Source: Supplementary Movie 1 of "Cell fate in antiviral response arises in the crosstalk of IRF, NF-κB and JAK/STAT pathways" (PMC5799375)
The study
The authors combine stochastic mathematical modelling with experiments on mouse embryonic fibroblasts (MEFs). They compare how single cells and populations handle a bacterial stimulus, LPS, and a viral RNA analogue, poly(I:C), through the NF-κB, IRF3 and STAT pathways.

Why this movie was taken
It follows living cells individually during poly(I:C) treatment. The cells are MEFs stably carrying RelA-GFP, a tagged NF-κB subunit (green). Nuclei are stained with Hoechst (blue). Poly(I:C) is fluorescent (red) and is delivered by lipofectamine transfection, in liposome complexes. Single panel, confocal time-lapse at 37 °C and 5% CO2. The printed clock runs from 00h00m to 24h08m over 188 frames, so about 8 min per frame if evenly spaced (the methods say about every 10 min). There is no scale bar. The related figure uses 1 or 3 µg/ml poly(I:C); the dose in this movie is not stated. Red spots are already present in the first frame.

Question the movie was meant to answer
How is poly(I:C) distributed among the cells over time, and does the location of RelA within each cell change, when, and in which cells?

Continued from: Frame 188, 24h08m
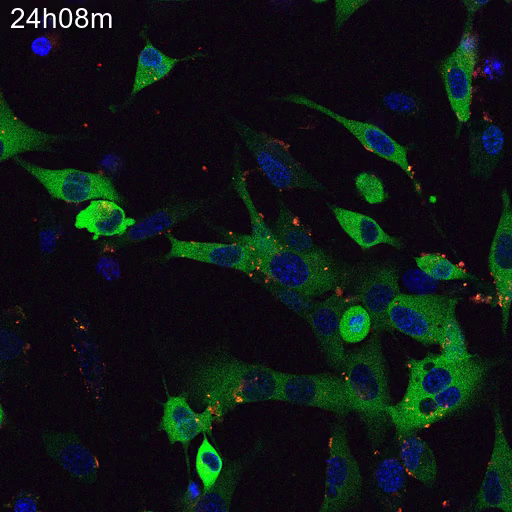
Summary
These fibroblasts respond to poly(I:C) with asynchronous NF-κB activation in a minority of cells: brief pulses in some, repeated or many-hour responses in others. From other work, transfected RNA that escapes endosomes engages RIG-I and MDA5; IKK then destroys IκBα and frees RelA to enter the nucleus. New IκBα later carries RelA out. The movie shows only the RelA movements, so these intermediate steps are inferred.

At 00h00m, RelA was mostly cytoplasmic and complexes lay largely on bare substrate. Nuclear RelA first rose at 00h38m in a left-hand cell, then near the top right, then at about 1h30m in the large cell, which reset by about 5h25m. By then motile cells had gathered complexes into clusters. New pulses continued late, in the top cell by 12h08m and the central spindle at 16h55m. The spindle reset by 20h16m and fired again by 21h02m, whereas the top-right responder held nuclear RelA for about 14 h. Most labelled cells excluded RelA at any given time, including 24h08m. Meanwhile several cells divided, one RelA-rich, poly(I:C)-bearing cell condensed and probably died at about 9h20m, and later compact or fragmented nuclei beside poly(I:C) also suggested death.

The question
The movie answers this partly. Poly(I:C) moves from sparse substrate puncta (00h00m) to uneven clusters on cell edges and around nuclei (05h56m onward), which cells then carry, share or shed. RelA location does change, in scattered cells at different times: nuclear in the left spindle and lower-left cells at 05h56m, in the top, left and lower-right cells at 12h39m, and in the central spindle at 18h20m. Many loaded cells stay off, so visible load does not predict response. The paper's LPS movie contrasts: most cells there gain nuclear RelA together within about 45 min and have largely cleared it before 2 h, so the scatter is not a fixed property of these cells. Its other poly(I:C) movie is also asynchronous. One plane cannot separate bound from cytosolic RNA, cells enter and leave, and no mock-transfected control is shown, so attributing each pulse to poly(I:C) remains an inference.

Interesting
First, fates after activation diverge. The large responder shows no clear second pulse for about 18 h after reset despite new complexes, although its nucleus is out of focus for about three hours near 15h30m to 18h30m. The central spindle instead fires twice, with onsets four hours apart, and the top-right cell barely resets. Refractory feedback, trapped RNA or fresh RNA release could each explain these. Confidence is high for the spindle's two pulses and moderate for the others. Re-transfecting reset cells with a second-colour RNA while imaging an endosomal-escape reporter would separate these.

Second, a cell that rounds by 12h08m forms two notched lobes at 12h54m, then merges them into one cytoplasm with two nuclei, still paired at 18h20m and probably at 24h08m, where round clear spaces resembling vacuoles lie beside them. Cytokinesis probably failed after furrowing began; whether poly(I:C) contributed is unknown, and other divisions here separate. A membrane marker and counts against mock-transfected cells would test it.

Third, one left-side cell contracts, re-spreads and then blebs persistently, from about 9 h to 24h08m. Reversible actomyosin contraction is likely, though sublethal stress is possible; tracking is fairly secure. Caspase and membrane-integrity reporters, with ROCK inhibition, would distinguish them.

